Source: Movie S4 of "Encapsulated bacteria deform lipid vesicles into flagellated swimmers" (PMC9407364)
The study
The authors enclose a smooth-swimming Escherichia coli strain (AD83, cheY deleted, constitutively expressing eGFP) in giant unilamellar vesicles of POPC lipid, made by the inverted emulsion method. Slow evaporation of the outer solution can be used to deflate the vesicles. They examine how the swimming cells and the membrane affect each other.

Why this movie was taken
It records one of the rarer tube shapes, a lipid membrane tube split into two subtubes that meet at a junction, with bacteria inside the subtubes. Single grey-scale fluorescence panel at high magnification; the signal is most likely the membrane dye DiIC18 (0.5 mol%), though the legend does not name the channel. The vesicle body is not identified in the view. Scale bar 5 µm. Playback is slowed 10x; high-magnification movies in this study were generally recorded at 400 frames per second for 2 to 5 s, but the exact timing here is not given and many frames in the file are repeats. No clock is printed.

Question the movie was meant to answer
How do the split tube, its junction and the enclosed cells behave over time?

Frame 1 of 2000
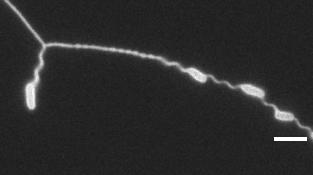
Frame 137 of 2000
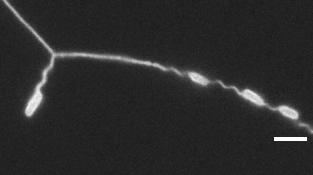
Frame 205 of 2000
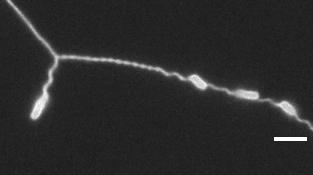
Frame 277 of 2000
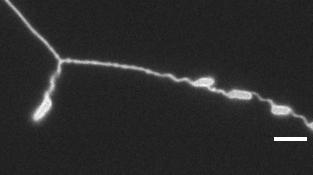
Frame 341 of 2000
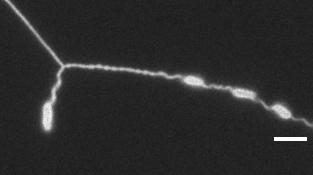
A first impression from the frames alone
The short branch glides broadside for about 20 µm without trailing behind. Seen: the cell's far pole makes nearly the same displacement as the junction. The junction-to-pole line changes only between roughly 4° and 23° from its starting side and ends within a degree or two of its first angle. Nearly all the displacement is across the branch, whereas the cell's thrust should act along it. Inference: a passive 10 µm arm towed at its base should have its tip lag and swing toward the cell-free tube, but it does not. Either fluid moves with the arm, or thrust and junction tension hold its heading while the arm slides along the other two tubes as on a rail. The first alternative would also imply that long-branch cells, moving only about 8 µm, slip backward relative to the fluid. The notes discuss flow but not this missing lag.

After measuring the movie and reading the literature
A towed bacterial side arm fails to trail
In one recording, a 10 µm membrane side arm holding one swimming bacterium is carried sideways for about 20 µm without swinging behind its attachment point, although a freely hinged arm in still liquid should have ended up trailing; what holds it is not known.

In this movie a membrane tube splits into a long branch with several bacteria and a short branch holding one. The junction slides towards the long branch's cells and carries the short branch with it. Does that branch move broadside without trailing, and why?

It does, in the one case available. The junction moves 19.5 µm and the cell's far pole 20.4 µm, while branch length stays 10.1 µm. Of the path, 20.1 µm is across the branch and 4.1 µm along it. The first reader's "returns to its first angle" is slightly wrong: averaged over wobble, the branch turns forward, from 19.8° to 11.3°. Drift is not the cause.

The missing lag is large. A rigid arm freely hinged on the measured path in still liquid would have swung to 101-103°; the real arm ends at 11°. Thrust along a straight arm has no moment about its hinge, so it cannot by itself prevent this (inference).

Either the liquid moves with the arm or a torque acts. A uniform flow reproduces the heading best of the simple models (2.1° rms), and Methods admit weak flows. But the cell-free tubes bow as strings dragged through resting liquid: sign opposite to sideways motion in 19 of 20 tube-time blocks, though these come from two tubes and only 5 of 10 parent blocks exceed 2 SE. Still liquid fits with cost 3.0, straight tubes 22.8, arm-compatible flows 12 or more. This is a model test without a known-flow control, and a free fit prefers a modest flow the other way. Uniform carrying flow is disfavoured; non-uniform flow is open.

That leaves a torque of roughly 1.5-2 pN µm, equivalent to turning at 0.6 rad/s. Wall-induced circling has the wrong sign if S4 is displayed like S5 and S1. I tested whether the flagella bundle pokes through the junction, where tube tension could grip it. It does not visibly: ripple beyond 1.7 µm is 0.02 µm on both tubes, against 0.12-0.13 µm on the arm and up to 0.13 µm behind another cell. Only a short wedged end, or torque made by the cell, remains; tilt-recovery tests are borderline.

The source paper reports that the junction moves and shows a still, but no lag or torque; Figs 1-3, S6 and S7 show no other split tube. The nearest other work opened is tension-driven junction sliding in the ER, without an active arm. None of four other movies has a split tube.

So the observation stands for one arm. Of the reader's readings, co-moving flow is disfavoured but not excluded, and thrust alone is insufficient. The cause is untested; tracer beads and stopping the motors would decide.

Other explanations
1. Fluid moves with the arm, about 25%. For: Methods admit occasional weak residual flows; a uniform flow of (2.1, 8.6) µm/s fits the arm to 2.1° rms without torque, better than a constant turn (3.7° rms). Against: the bows (best compatible flow (5,-1) costs 12.1 against 3.0). If tension is only 0.5 pN the bows suggest (1.8, 0.6) µm/s (cost 14.6), and the passive arm still ends at 83°. The bow test has no positive control with known flow; non-uniform or height-dependent flow is untested.
2. Wall-induced circling as in free E. coli, about 10%. For: a constant 0.61 rad/s turn, counterclockwise on screen, would do. Against: free cells in S5 turn clockwise (6 of 10 tracks beyond 45°, 0 counterclockwise). In S1 12 tracks are clockwise and 6 counterclockwise, the latter including the two circling vesicles; 1 fast track turned +46°. Display orientation of S4 is assumed equal. S2 and S3 turn weakly counterclockwise: S2 two-cell axis 7°/s, S3 body angle 8°/s, against 35°/s needed. The paper finds no vesicle turning bias.
3. Thrust along the arm holds it (first reader), about 5%: no moment unless offset or the base bends.
4. Contact with the glass or an arm tilted out of plane, about 10%: contact alone should add lag; constant projected length and focus argue against tilt.
5. Camera or stage drift: excluded as a full explanation by differential motion.

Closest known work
Nearest opened: PMC9407364 (source), same movie, reports a moving junction only.
PMC11494354 (opened, passages): ER as an active liquid network; junctions slide under tubule tension, angles near 120°. Same: tension-driven three-way junction sliding. Different: no dangling active arm, no heading or lag question; estimated mobility 0.03 µm/s.
PMC13086583 (opened, passages): E. coli torque dipole near a wall turns cells and discs clockwise. Same: a candidate torque source. Different: no tube or junction, probably the wrong sign here.
Abstract only: PMC10339789 (ER nanotubes), PMC6334941 (solid bodies in tethers).
Left as new: one measured case in which a sliding membrane junction carries a bacterium-filled arm broadside at nearly fixed heading. Searches found no report, within open-access titles and abstracts; known tether-junction work outside that index was not checked.

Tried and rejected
- Bundle projecting past the node: no ripple on either tube beyond 1.7 µm, positive controls clear. Frame-to-frame jitter there rises smoothly from 0.07 to 0.10 µm with distance, no excess near the node.
- Body-roll frequency to calibrate time: no clear peak.
- Pole-on-junction regression: slope -0.24 [-0.42, -0.06] at 0.1 s; intervals include zero at 0.2-0.4 s. Sign fits a rod in resting fluid, but wobble about the arm's centre gives the same sign; not relied on.
- Forward tilt preceding faster sliding: r 0.38, 0.54, 0.59 against null 0.31, 0.45, 0.53, but shares junction noise. Repeated with a gap and body-axis tilt: r 0.29 and 0.37 for junction, not clear.
- Wall circling: sign in S5 and most of S1 is opposite.
- First S3 segmentation caught the scale bar; redone in a check.

